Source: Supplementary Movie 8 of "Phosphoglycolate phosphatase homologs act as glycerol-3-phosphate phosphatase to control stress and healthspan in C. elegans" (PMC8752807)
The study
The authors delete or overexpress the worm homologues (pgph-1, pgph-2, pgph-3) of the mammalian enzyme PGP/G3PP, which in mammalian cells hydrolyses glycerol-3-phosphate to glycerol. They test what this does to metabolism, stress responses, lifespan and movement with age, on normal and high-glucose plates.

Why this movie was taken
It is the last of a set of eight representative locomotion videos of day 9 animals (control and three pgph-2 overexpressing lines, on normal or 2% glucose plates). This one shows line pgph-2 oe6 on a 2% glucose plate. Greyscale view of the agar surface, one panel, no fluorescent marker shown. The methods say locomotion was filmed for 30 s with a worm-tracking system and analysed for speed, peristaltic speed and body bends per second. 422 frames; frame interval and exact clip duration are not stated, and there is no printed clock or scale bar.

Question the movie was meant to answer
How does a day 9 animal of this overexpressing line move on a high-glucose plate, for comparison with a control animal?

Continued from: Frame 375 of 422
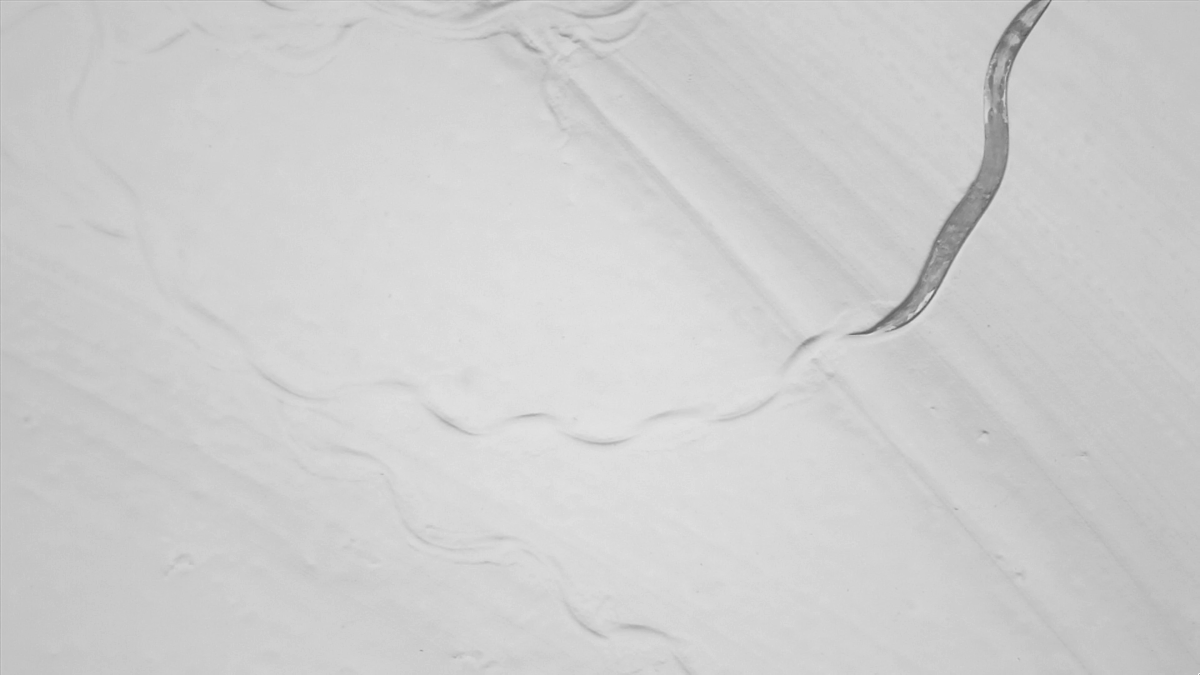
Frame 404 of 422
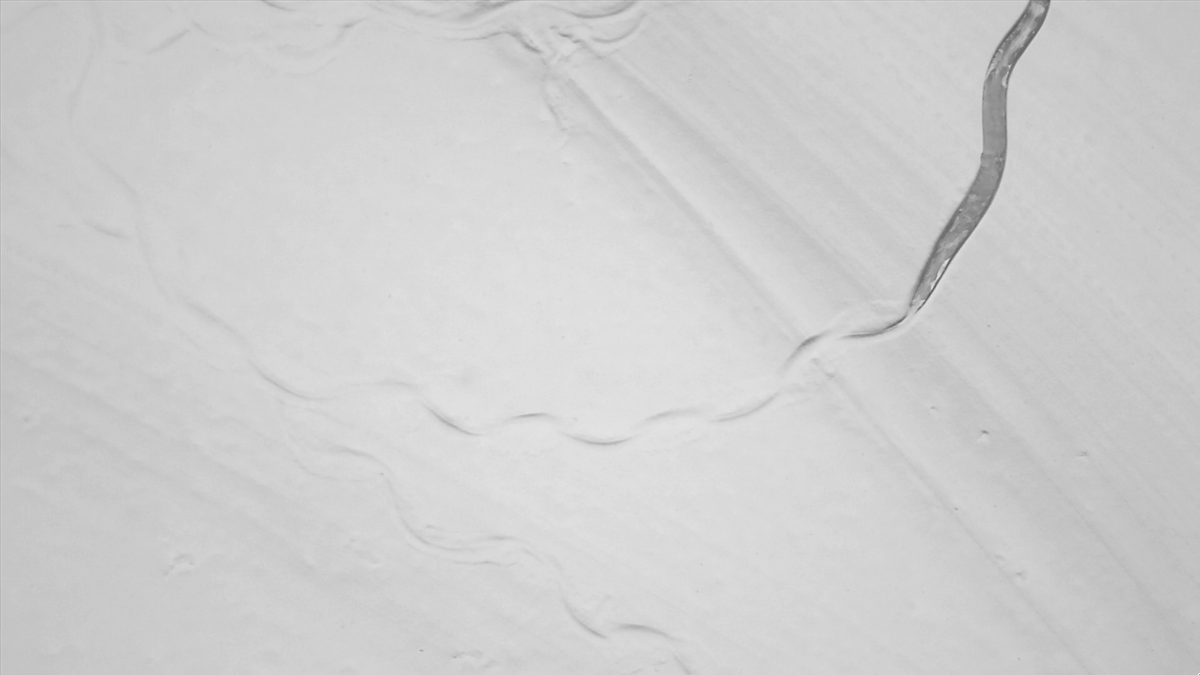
The worm completes its delayed head switch and speeds up a little. From about frame 384 the part of the head still in view bends toward the opposite side, and by frame 404 that new bend lies behind the probable terminal bulb as the bulb leaves the view. The opposing head muscles have therefore probably taken over, and the bend is being handed to the neck as in earlier cycles. The nose itself is out of view, so its own posture cannot be read.

The trunk advances nearly 10% of a body length, at the front, at the probable vulva and at the rear, against 7–8% in the interval before. Front, middle and rear quicken together, which fits a general rise in motor activity or lower local agar resistance better than a change in one body region.

The front-trunk bend stays almost fixed on the agar as the probable vulva slides up to it, so midbody muscle is inheriting that curvature. The last arch runs off the tail, leaving fresh groove, and the rear straightens as in earlier cycles. The pace argues against progressive fatigue within this clip, but says nothing specific about PGPH-2.

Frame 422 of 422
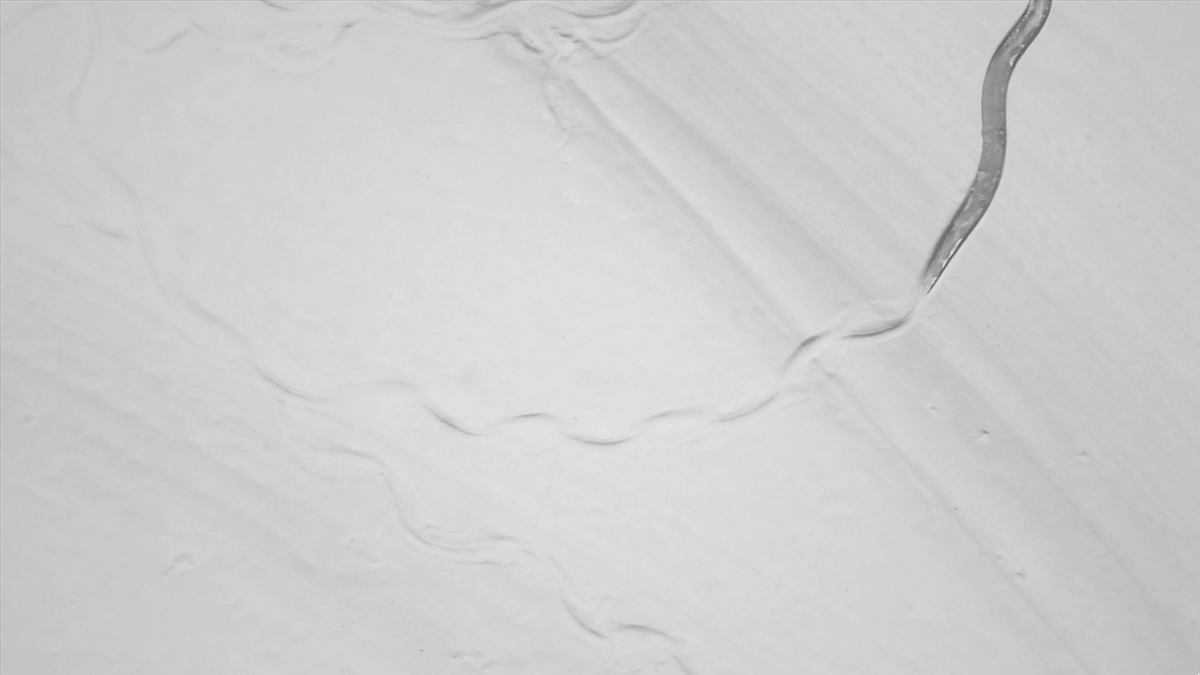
The worm sustains its quicker pace to the end of the clip. The probable vulva and the rear trunk each advance about 6% of a body length in 18 frames, equivalent to roughly 10% per 30 frames, without a pause or backward slip. Matching gains at midbody and rear suggest the trunk slides as a unit.

The midbody bend stays almost fixed on the agar while the probable vulva passes ahead of its apex, so muscle behind the vulva now carries that curvature. Near the edge of the view, the neck slides through the newest bend, so the completed head switch is being inherited in order. The rear remains fairly straight and leaves fresh groove, probably drawn partly by thrust from farther forward. The head is out of view.

Over the whole clip the body has advanced roughly 1.4 body lengths with no reversal, its pace varying only between about 7 and 11% of a body length per 30 frames. If the clip lasts 30 s, that is about 0.045 body lengths per second: coordinated but unhurried crawling. Whether PGPH-2 improved it requires the control.

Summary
The worm crawls by alternating contraction of dorsal and ventral body-wall muscle. Head motor circuits start each bend, and trunk motor neurons, probably B-type with stretch feedback, pass it tailward. The agar groove mostly holds the bends while the body slides through them, but not perfectly: trunk bends drift backward over the agar by about 1.5–4% of a body length while the body gains about 9%.

From frames 1 to 75 the head makes a deep swing near an agar ridge, and the trunk inherits it. The worm then crosses the ridge zone without reversing. Successive bends follow, with same-side head bends about 95–135 frames apart. The nose hesitates around frames 165–180 while the trunk keeps driving. After frame 345 the nose tips briefly to the other side, then recurls, and the switch is completed only from about frame 384. Trunk advance stays between about 7 and 11% of a body length per 30 frames throughout, slowest in frames 45–105 and 344–374. Total advance along the curved track is about 1.4 body lengths.

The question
The movie answers the first half. This day 9 animal crawls forward throughout, with coordinated, tailward-travelling bends, modest slip and no reversal; frames 1, 135, 255 and 344 show the bends and the lengthening track. If the clip lasts 30 s, its mean speed is about 0.045 body lengths per second, with one head cycle every 7–10 s. That conversion is uncertain, because the paper's clips differ about twofold in frame count.

The paper's control on 2% glucose (Supplementary Movie 5) looks very different: over 557 frames its head swings slowly to one side and back while its tail stays almost in place. But the overexpressing lines on glucose also differ. The oe1 animal (Movie 6) reverses early, then crawls forward, while the oe4 animal (Movie 7) advances, stalls and backs up. The two that make little headway lie on churned surfaces and the two that progress lie on smooth agar, so surface is confounded with genotype. These single animals cannot show that PGPH-2 caused the difference, although later group data report more body bends in pgph-2 overexpressing animals on 2% glucose (PMC10457390). Nothing seen here reports glycerol-3-phosphate metabolism.

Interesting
First, the course curves steadily to one side, by roughly 60° between frames 1 and 344. Successive neck bends toward that side reach about 65–80°, against about 50–55° on the other, both at the ridge and beyond it. The turn and the asymmetry are clear; the cause could be a chemical gradient, a dorsoventral bias or surface contact, and ridge contact alone is less likely. Testing would mean filming many animals on smooth and grooved agar, scoring which side is ventral.

Second, the head twice failed to complete a switch at first, near frame 175 and after frame 345, and both times the trunk kept advancing at 7–10% per 30 frames. Head steering and trunk rhythm may be partly separable. Confidence is moderate for the events and low for the mechanism. Calcium imaging of head and B-type motor neurons during crawling could test it.

Third, the rear repeatedly flattens (frames 135 and 422) while still advancing. Wave phase explains part of this, but weaker posterior contraction is possible; confidence is low. Curvature maps over many cycles, with muscle calcium imaging in young and old animals of control and overexpressing lines, would separate these.

